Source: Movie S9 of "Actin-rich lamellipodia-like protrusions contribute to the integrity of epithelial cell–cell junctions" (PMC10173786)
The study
The authors use electron microscopy, live imaging and proteomics in cultured MDCK (dog kidney epithelial) cell monolayers to study how actin and the membrane-binding protein MTSS1 are organised at cell-cell junctions.

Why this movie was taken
It is the drug-treated half of a pair; the other movie shows cells given DMSO only. Here the cells are treated with CK-666 (100 µM), an inhibitor of the Arp2/3 complex, which nucleates branched actin filaments. Cells express EGFP-tagged LifeAct, which labels F-actin, shown in grey on black. The cells are in a confluent monolayer, so dark areas around the bright cells should be occupied by neighbours with little or no visible marker; expression level can differ between cells. Single panel, confocal time-lapse, 63x water objective, 37 °C. The printed clock runs from 00:00 to 05:00, most likely minutes:seconds (the unit is not stated). No scale bar in the frames.

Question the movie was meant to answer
How do F-actin and the cell edges at cell-cell junctions behave over time when the Arp2/3 complex is inhibited?

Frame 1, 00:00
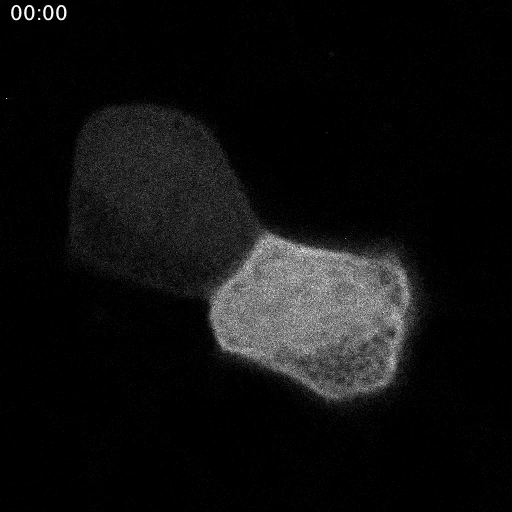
MDCK cells form a sheet in which each cell is held to its neighbours by cadherin-based lateral junctions, backed on both sides by cortical actin. In epithelia these contacts are not static: Arp2/3 nucleates branched actin that can push small protrusions of membrane against the neighbour, while actomyosin pulls the border taut. MTSS1, which binds both curved membrane and actin regulators, is a candidate for linking the two. CK-666 holds Arp2/3 inactive, so the experiment asks which edge movements need branched actin.

Two neighbouring cells express LifeAct, one strongly and one weakly, and the unlabelled surroundings are presumably other cells of the monolayer. The strong expresser has a nearly continuous F-actin cortex, a modest rim about a quarter brighter than its interior, so treated cells still keep junctional actin, probably including linear filaments. Its borders run smoothly between corners, with no distinct protrusions resolved. The diffuse interior probably includes LifeAct that is unbound or on monomeric actin, and the dark mottling near two edges is probably organelles that exclude it. The weak expresser has the same layout at lower signal: a faint rim, roughly a tenth brighter than the cytoplasm inside it, and a darker, mottled crescent along one side. One still frame cannot show whether the edges are quiet, and how long the drug has acted is not stated.

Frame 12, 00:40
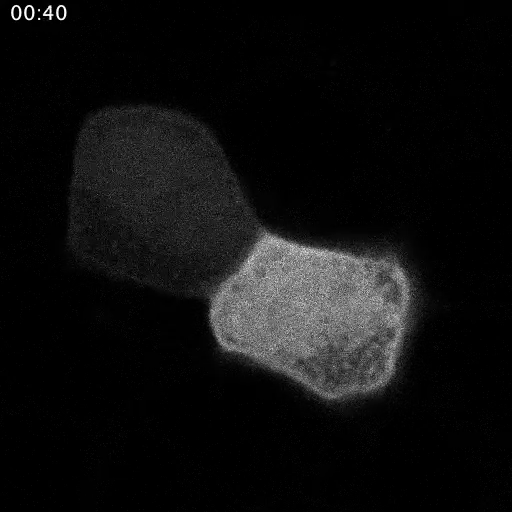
The junctions stay almost still over these 40 s (if the clock reads minutes:seconds). The strong expresser keeps the same corners and smooth borders, including the contact with its weak neighbour, and no protrusion is seen to push out and retract. Its F-actin rim persists without a clear gap, so the cortex is being maintained while Arp2/3 is inhibited. Actin filaments usually turn over within tens of seconds to minutes, so formins probably help replenish it, although stable older filaments could also last this long.

The cell interior is not frozen: the dark, probably organelle-filled patches near the far edge and lower corner change shape and regroup slightly, which suggests that intracellular movement continues while the borders hold. The weak expresser's faint rim is just as strong relative to its cytoplasm as at the start, so this cell too keeps a steady cortex. Quiet edges fit a loss of branched-actin pushing, but only comparison with DMSO-treated cells can show whether the drug causes this.

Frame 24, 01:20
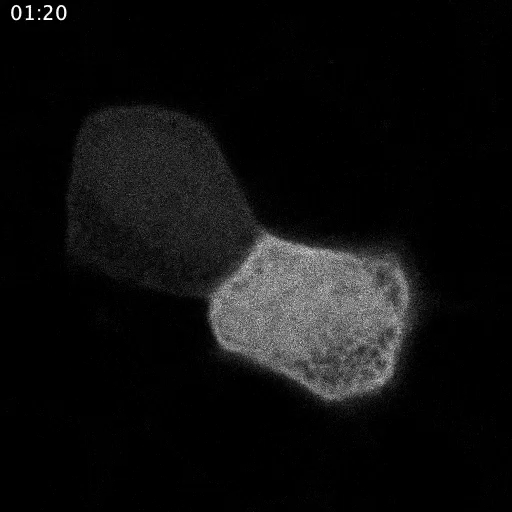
The junctions continue to hold their positions, so pushing and pulling forces across them appear balanced while Arp2/3 is inhibited. The strong expresser's corners, probably where three cells meet, stay in place, and its edges neither bulge into neighbours nor retract by more than the small frame-to-frame variation. Its F-actin rim persists too, with no lasting local build-up of LifeAct like that expected under a growing protrusion. In the companion DMSO movie, F-actin patches and bulges along the cell edges change shape within about 30–60 s, so 80 s of quiet is becoming informative, although protrusions below the resolution or shorter than the 10 s between images would be missed.

Inside the cell, the LifeAct-excluding patches in the lower corner now resolve into more discrete spots and have regrouped, while those along the far edge shift less. These are probably vesicles or mitochondria moving on microtubules, although a slight focus change could add to the effect. The quiet therefore seems specific to the borders, not a general arrest of the cell.

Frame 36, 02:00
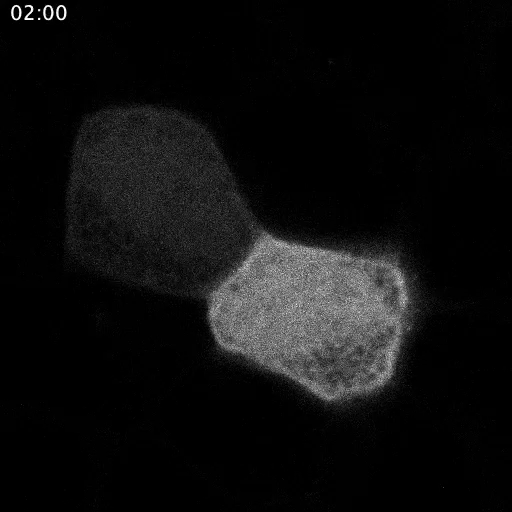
Two minutes in, most of the junction remains nearly static with Arp2/3 inhibited: the border shared by the two labelled cells keeps its line and corners, and F-actin still lines the strong expresser's cortex. Junctional actin therefore does not collapse on this timescale, probably because linear filaments and actomyosin tension sustain it.

The exception lies midway along the strong expresser's far edge. The rim there becomes notched from about 01:40, and at 01:50 a small LifeAct spot, about 2% of a cell width across, appears just outside the notch and is still there at 02:00. It could be a small actin protrusion, made by residual Arp2/3 or by linear nucleators, or a fold of tilted lateral membrane. The cortex between the notch and the upper far corner also brightens by roughly 15% over this interval, so actin may be gathering locally, although a small focus change could contribute.

The labelled pair meanwhile creeps slowly together. The weak expresser's two side borders shift the same way by about 2% of its width, so it is being carried along rather than dented. The LifeAct-excluding patches keep regrouping in the strong expresser's lower corner.

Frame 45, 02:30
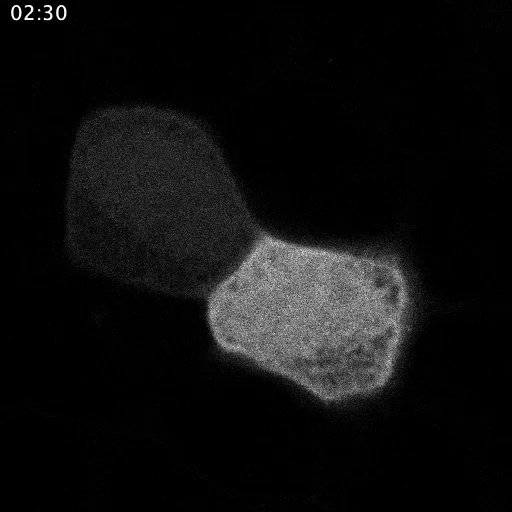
Most junctions still hold against one another without branched-actin nucleation: the strong expresser's corners and its contact with the weak neighbour stay in place, and F-actin continues to line its cortex.

Activity is confined to the middle of the strong expresser's far edge. The actin rim turns inward there in a small kink that is now clearer and persistent. Very faint outlines show that the border between two unlabelled neighbours runs up to this edge beside the kink, so the kink probably lies near a multicellular corner, where pull along a neighbouring border could shape it. The small LifeAct spot just outside the kink persists through most of this interval and begins to weaken at 02:30. A single weak spot that stays in place for about 40 s is the only candidate for a protrusion so far, and it does not spread along the edge. The cortex above the kink returns to its earlier brightness, so any local gain of actin there was brief.

The LifeAct-excluding patch in the lower corner spreads and regroups, so probable organelles keep moving, while the spots by the upper far corner mostly stay put.

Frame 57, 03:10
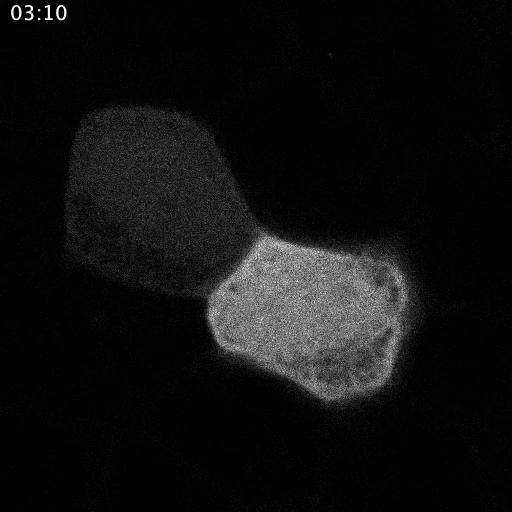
The cell borders remain in balance past three minutes of recording under Arp2/3 inhibition: both labelled cells keep their corners and shared contact. The small LifeAct spot outside the kink fades away by about 02:50 and no other protrusion replaces it.

The inward kink midway along the strong expresser's far edge slowly deepens over this interval, by roughly 1% of the cell's width, while the F-actin rim just above it dims slightly. A change this slow, in one direction, fits creeping tension or pressure at the probable multicellular corner better than a branched-actin push, although a tilted membrane moving through focus could look similar.

Just inside the cortex below the kink, a LifeAct-excluding patch becomes a more distinct elongated streak, while the patch in the lower corner regroups. Probable organelles are therefore still rearranging over tens of seconds beside a border that changes much more slowly.

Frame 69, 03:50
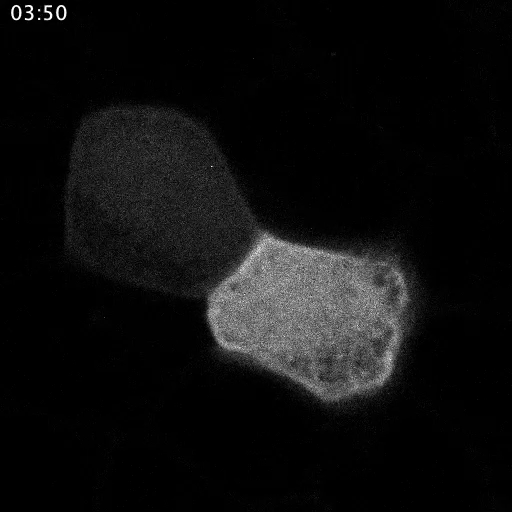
The junctions stay largely at rest with Arp2/3 inhibited: both labelled cells keep their corners and shared contact, and no resolved protrusion extends or retracts. The inward kink on the strong expresser's far edge reaches about its greatest depth in this interval, roughly 2% of the cell's width deeper than at the start, and holds there. It has taken about two minutes to form, so it is a slow adjustment of the contact rather than a protrusive cycle.

Organelle-scale movement continues beside these quiet borders. The LifeAct-excluding streak below the kink loses its elongated form and breaks into rounder spots, and the lower-corner patch becomes more finely mottled. Near the upper far corner, a dark spot becomes rounder and more distinct while staying close to its earlier position. The streak was therefore probably a passing alignment of vesicles or mitochondria rather than a fixed structure under the cortex.

The F-actin rim as a whole keeps the same contrast with the interior. Only the stretch between the kink and the upper far corner is weaker than before, which could mean locally thinner cortical actin or a slight tilt out of focus.

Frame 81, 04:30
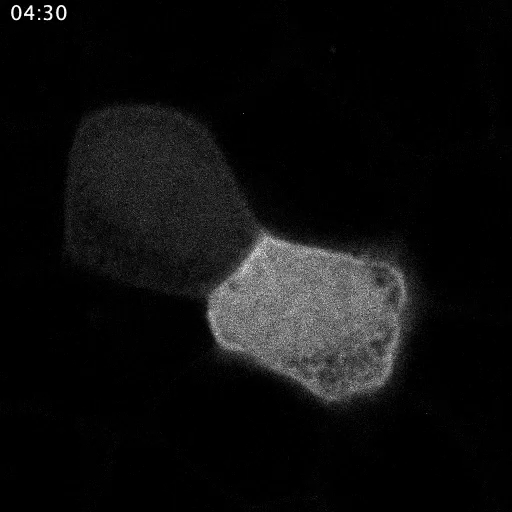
The junctions remain balanced with Arp2/3 inhibited: both labelled cells keep their corners and shared contact, and F-actin still lines the strong expresser's cortex. No resolved protrusion extends and retracts.

The kink midway along the strong expresser's far edge persists through most of this interval with some fluctuation, then looks shallower at 04:30, where the actin rim runs more smoothly past it. The contact may be starting to relax as tension or pressure shifts against its unlabelled neighbours, or a tilted fold may have moved slightly through focus. This softening is small and could be passive, so it is not a protrusion cycle.

Below the kink, the LifeAct-excluding spots draw into a short streak and then become less distinct, while the lower-corner patch regroups. The spots near the upper far corner stay nearly in place, so probable organelle movement remains local and uneven.

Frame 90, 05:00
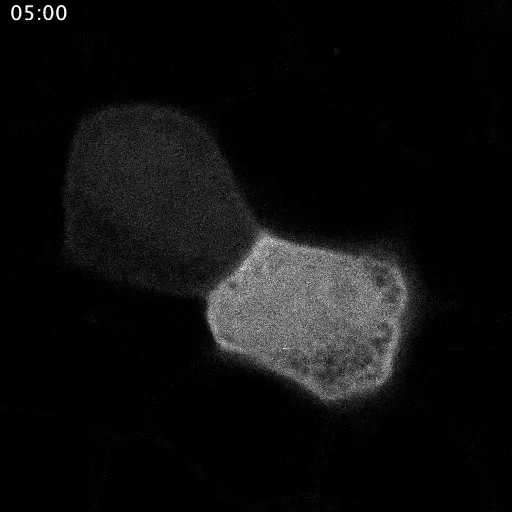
The junctions end the five minutes much as they began: with Arp2/3 inhibited, both labelled cells keep their corners and shared contact, F-actin still lines the strong expresser's cortex, and no resolved protrusion extends and retracts in this last interval. Ongoing branched-actin nucleation therefore does not seem necessary for holding these borders over a few minutes. Linear filaments, actomyosin tension and cadherin adhesion probably suffice, although residual Arp2/3 activity or older branched filaments could contribute.

The kink on the strong expresser's far edge becomes shallow at 04:40 and is still present but shallower at 05:00 than when it was deepest, so the contact has partly relaxed. Its position does not change, which favours a lasting landmark there, probably the nearby multicellular corner. Just inside it, LifeAct-excluding spots become clearer and regroup, so probable organelles still move beside the quiet border.

In the companion DMSO movie, by contrast, cell edges carry uneven bright F-actin patches that bulge and change shape throughout. The quiet here is therefore consistent with loss of Arp2/3-driven pushing, although each movie shows only a pair of labelled cells.

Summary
MDCK cells hold their shared borders through cadherin adhesion, supported by cortical actin and balanced by actomyosin tension. Branched actin made by Arp2/3 can push membrane against a neighbour. CK-666 should remove most of that push.

From 00:00 to 05:00, the two labelled cells keep their corners and shared contact, apart from a slow creep of one or two percent of a cell width. F-actin lines the strong expresser's cortex throughout, so junctional actin does not collapse. Linear filaments, probably formin-made, and older branched filaments could sustain it.

Small adjustments occur midway along the strong expresser's far edge, beside the place where two unlabelled neighbours meet. A kink there deepens from about 01:40, is deepest around 03:20–03:50 and has partly relaxed by 05:00. A small LifeAct spot appears just outside it at 01:50 and fades by about 02:50. Meanwhile LifeAct-excluding patches, probably organelles, keep regrouping, so the cell interior is not arrested. Minutes are assumed from the clock.

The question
With Arp2/3 inhibited, the cell edges stay mostly smooth and nearly still, and the F-actin rim is even and steady. The frames at 00:00, 01:20, 02:30, 03:50 and 05:00 show this best. In the companion DMSO movie, edges carry uneven F-actin patches and bulges that change within about 30–60 s. Measured in the same way, DMSO edge positions fluctuate about three times as much, and rim brightness about four times as much. The treated weak expresser is as quiet as the strong one, so heavy LifeAct expression alone is unlikely to explain the calm, although LifeAct can alter actin in a dose-dependent way (PMC6397297).

The pair of movies fits a need for Arp2/3 in these edge movements but does not prove it. Each shows only two labelled cells, the treatment time is unknown, expression and perhaps focal level differ, and protrusions that are very small, brief or outside the focal plane would be missed. LifeAct also cannot distinguish branched from linear filaments.

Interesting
First, the kink forms over about two minutes and partly relaxes at one place, beside a probable multicellular corner. Changing tension along the neighbours' border could cause it, or a tilted membrane moving through focus. I am fairly sure of the slow change, less of its cause. A membrane marker in all cells with z-stacks, followed by laser cutting of that border, would separate shape from tension.

Second, the LifeAct spot outside the kink lasts about 40–60 s and is the only candidate protrusion. It could come from residual Arp2/3 activity, from linear nucleators or from a membrane fold. My confidence that it is a protrusion is low. Faster imaging with a membrane marker, adding a formin inhibitor to CK-666, would test it.

Third, LifeAct-excluding patches in the strong expresser's lower corner lose most of their pattern within about two minutes, while spots near the upper far corner keep theirs. Organelles may be tethered differently in the two regions. I am fairly sure of the contrast, but not of their identity. Mitochondrial and endosomal markers, with and without nocodazole, would test both.

